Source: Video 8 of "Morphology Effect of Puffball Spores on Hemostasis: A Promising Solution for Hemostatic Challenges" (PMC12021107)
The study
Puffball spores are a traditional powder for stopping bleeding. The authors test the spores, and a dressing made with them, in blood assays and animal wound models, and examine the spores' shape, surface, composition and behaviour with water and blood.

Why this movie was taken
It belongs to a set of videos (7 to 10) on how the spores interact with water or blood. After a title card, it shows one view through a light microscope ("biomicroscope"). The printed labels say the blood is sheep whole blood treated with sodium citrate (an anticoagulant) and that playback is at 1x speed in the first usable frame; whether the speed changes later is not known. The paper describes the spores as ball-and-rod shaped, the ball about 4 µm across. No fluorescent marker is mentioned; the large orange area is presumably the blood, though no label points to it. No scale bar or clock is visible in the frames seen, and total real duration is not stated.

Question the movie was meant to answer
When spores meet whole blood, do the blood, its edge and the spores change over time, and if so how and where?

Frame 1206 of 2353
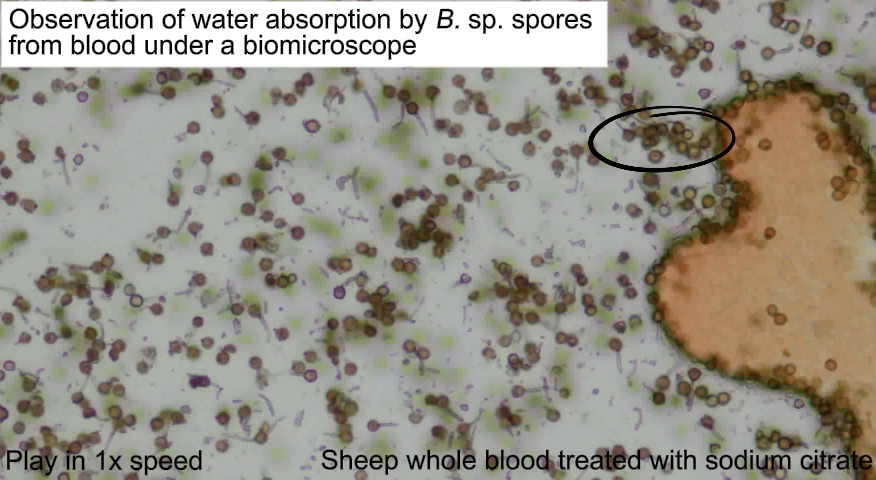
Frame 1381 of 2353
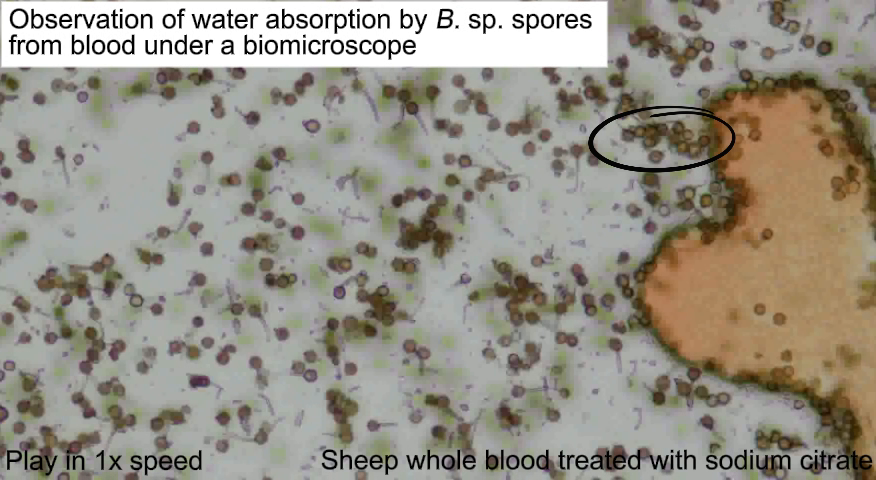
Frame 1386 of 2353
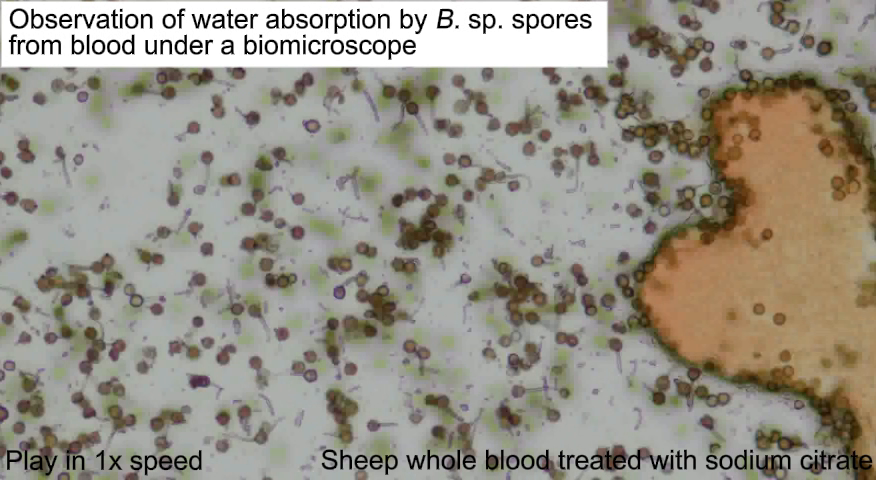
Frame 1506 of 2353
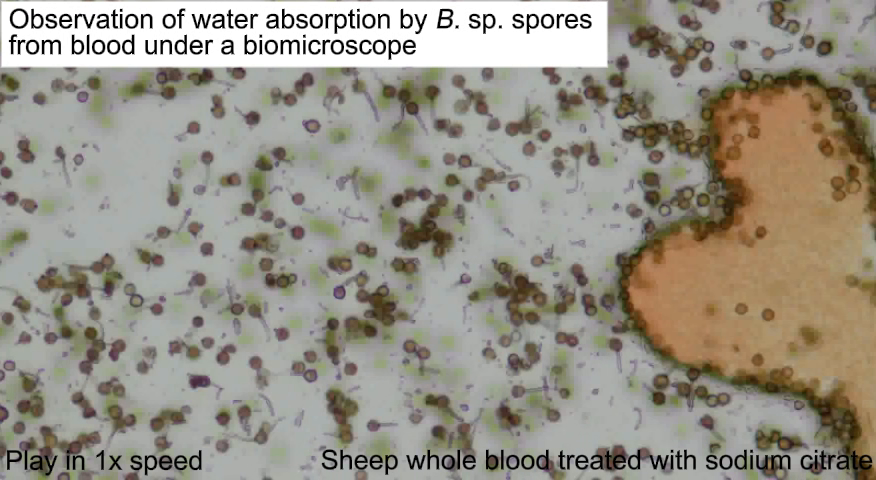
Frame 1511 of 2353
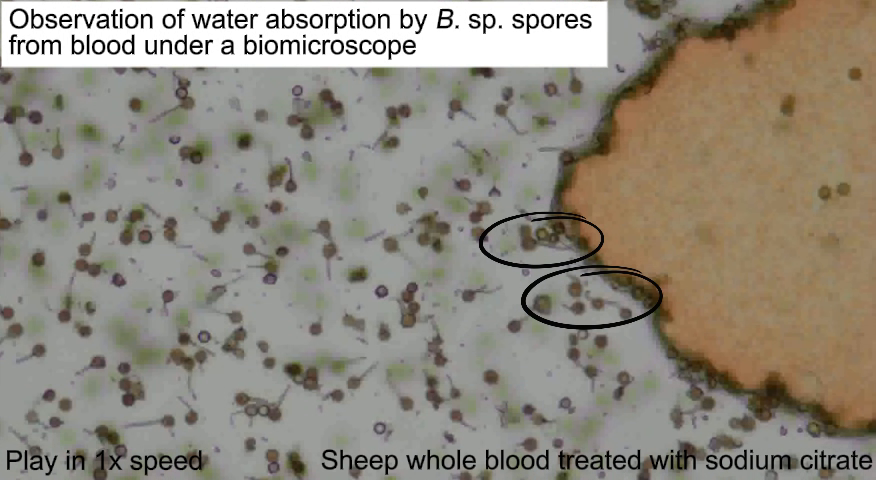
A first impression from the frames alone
Paling appears to travel outward along touching spores, ahead of the red cells. Seen: after the refocus near frame 1206, spores near the blood are already pale and golden-centred while those at the clump's outer end look darker. By 1276-1386 more of the outer chain looks golden, and by 1411-1478 the small cluster beyond it does too. The coloured blood edge does not reach these spores, and a separate spore just below the chain stays dark and reddish throughout. Inference: plasma may wick from spore to spore through contacts and rods, leaving red cells behind. The notes set this clump aside because of the refocus, but the comparison here starts after it and has a nearby unpaled spore. This is the closest the movie comes to the titled absorption, although it would be wetting between spores rather than uptake into walls. Residual focus drift remains a serious alternative.

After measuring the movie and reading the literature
Spore clump wets suddenly ahead of blood edge
A few spores in one clump in front of an advancing blood edge changed abruptly, most turning from reddish to golden, before the coloured blood reached them; fluid spreading between touching spores is the likely cause, but an outward order and the nature of the fluid were not established.

What did not hold comes first. The claim that paling travels outward along touching spores needs an ordering test, and it failed: among 7 clump positions, step time did not rise significantly with distance from blood (rho 0.21, p 0.66). The claim that plasma leaves red cells behind needs a fluid tracer, which this movie lacks.

A narrower event is real. These puffball spores repel water yet slowly take up blood. In the second contact of Video 8, members of the circled clump change abruptly at about frames 1241-1261 and stay changed. With the drawn ellipse masked, 4 of 32 spore detections 40-100 px from the blood changed, all in the clump and its outer cluster; two may belong to one spore, so this is 3 or 4 spores. None of 219 detections beyond 150 px changed. Hue became more golden in three spores by 5.8-9.4 against a far-field SD of 1.37, while the separate spore just below the chain did not (-2.0). Focus drift and encoding therefore cannot be the main cause, though encoding limits timing to about 8 frames.

The first reader's timing needs correction. This is a burst rather than a progression to frame 1478. The outer cluster looked late because the ellipse hid it until 1381. Inner spores were already golden by the earlier refocus, so the start is unseen. The tip spore of the chain changed shape or place, with doubtful hue change, and one clump spore did not change.

The likely cause, inferred, is local capillary wetting: fluid fills gaps between spores, replaces air and pulls spores together. A yellowish haze appears between clump and blood, but it could be plasma, thin whole blood or glow from the nearing edge. In dyed water (Video 7), a purple spore joined by its rod to a wet clump turned golden-green together with the rod at frame 733, and all of about 4 episodes in the viewed crops involved linked objects. That supports contacts or rods as a route, in water. Against exclusivity, an apparently free spore 18 px from the blood also changed. A film on the glass or condensation may contribute, and surface wetting cannot be told from filling.

The paper shows and circles this event as absorption, but the text reports only bulk uptake. Figures 1, 3 and 4 and the Supporting Information passages read add no spore-level timing. Capillary passage of plasma through packed microspheres is known (PMC8144965). What remains new is modest: one measured clump of loose spores wetting suddenly ahead of the visible blood edge. Dyed plasma, labelled red cells and fixed focus would decide the rest.

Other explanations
1. Focus drift, 0.03 as main cause: against it, 0 of 219 far spores change and the separate spore does not. The refocus is earlier, about 1169-1181.
2. Encoding, 0.03 as whole cause: refreshes shift all spores by a few levels; clump changes are larger and persist through later refreshes. It does limit timing.
3. Film on the glass, 0.2 as main route: for it, the free spore (704,93) changed at 18 px. Against it, 28 of 32 detections at 40-100 px did not change, including the separate spore. An invisible thin film is not excluded.
4. Vapour or capillary condensation, 0.1: for it, objects in the Video 7 air pocket clear away from the visible edge. Against it, the confined burst in Video 8. Humidity was not measured.
5. Movement or rotation without wetting, 0.1: for it, the outer cluster and fragment move and (629,134) barely changes hue. Against it, lasting hue changes in (627,98), (640,132) and (652,141) of 5.8-9.4 against a far SD of 1.37.
6. Filling of the hollow spore rather than surface wetting: not separable in Video 8. In Video 7 one bulb turns evenly translucent between frames 766 and 775, compatible with filling.
7. The haze may be glow from the approaching blood edge or a thin layer of whole blood rather than plasma; colour alone cannot decide.

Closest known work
PMC12021107 (opened; source): shows and circles this event as absorption. What is left is the event's timing and counts, unaffected neighbours, and the failed test for order.
PMC8144965 (opened, passages): nearest for the plasma idea; stacked 10-100 micrometre microspheres block red cells while capillary force drives plasma on. Differs: engineered packed bed, plasma measured; here loose water-repellent spores and unidentified fluid.
PMC6099950 (opened, passages): review of liquid marbles; powders such as Lycopodium at liquid surfaces, attraction by menisci, engulfment. Differs: no wetting of a clump ahead of blood.
PMC5507864 and PMC7776970 (not opened; search openings only): pore-filling events and Haines jumps in porous media; leads on jump-like filling.
Searches found no puffball paper on spore-to-spore wetting by blood.

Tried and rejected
Ordered outward travel: rho 0.21, p 0.66 with 7 clump positions; not supported. Global focus or light change: rejected. Small-patch hue traces alone: too affected by refresh frames, so whole-patch steps were fitted; these fits have R2 0.64-0.84 in the changed positions but 0.28-0.53 in most controls, and (687,134) also drifts (rms 8.2). Whole-segment scan: false events from ellipse removal at 1385 and 357, and spores entering focus or moving; not used for rates. Detections on the ellipse from a check were dropped after masking. No physical speed is given: no scale bar, frame rate unchecked. Not possible with these data: plasma tracer, labelled red cells, fixed-focus repeat.

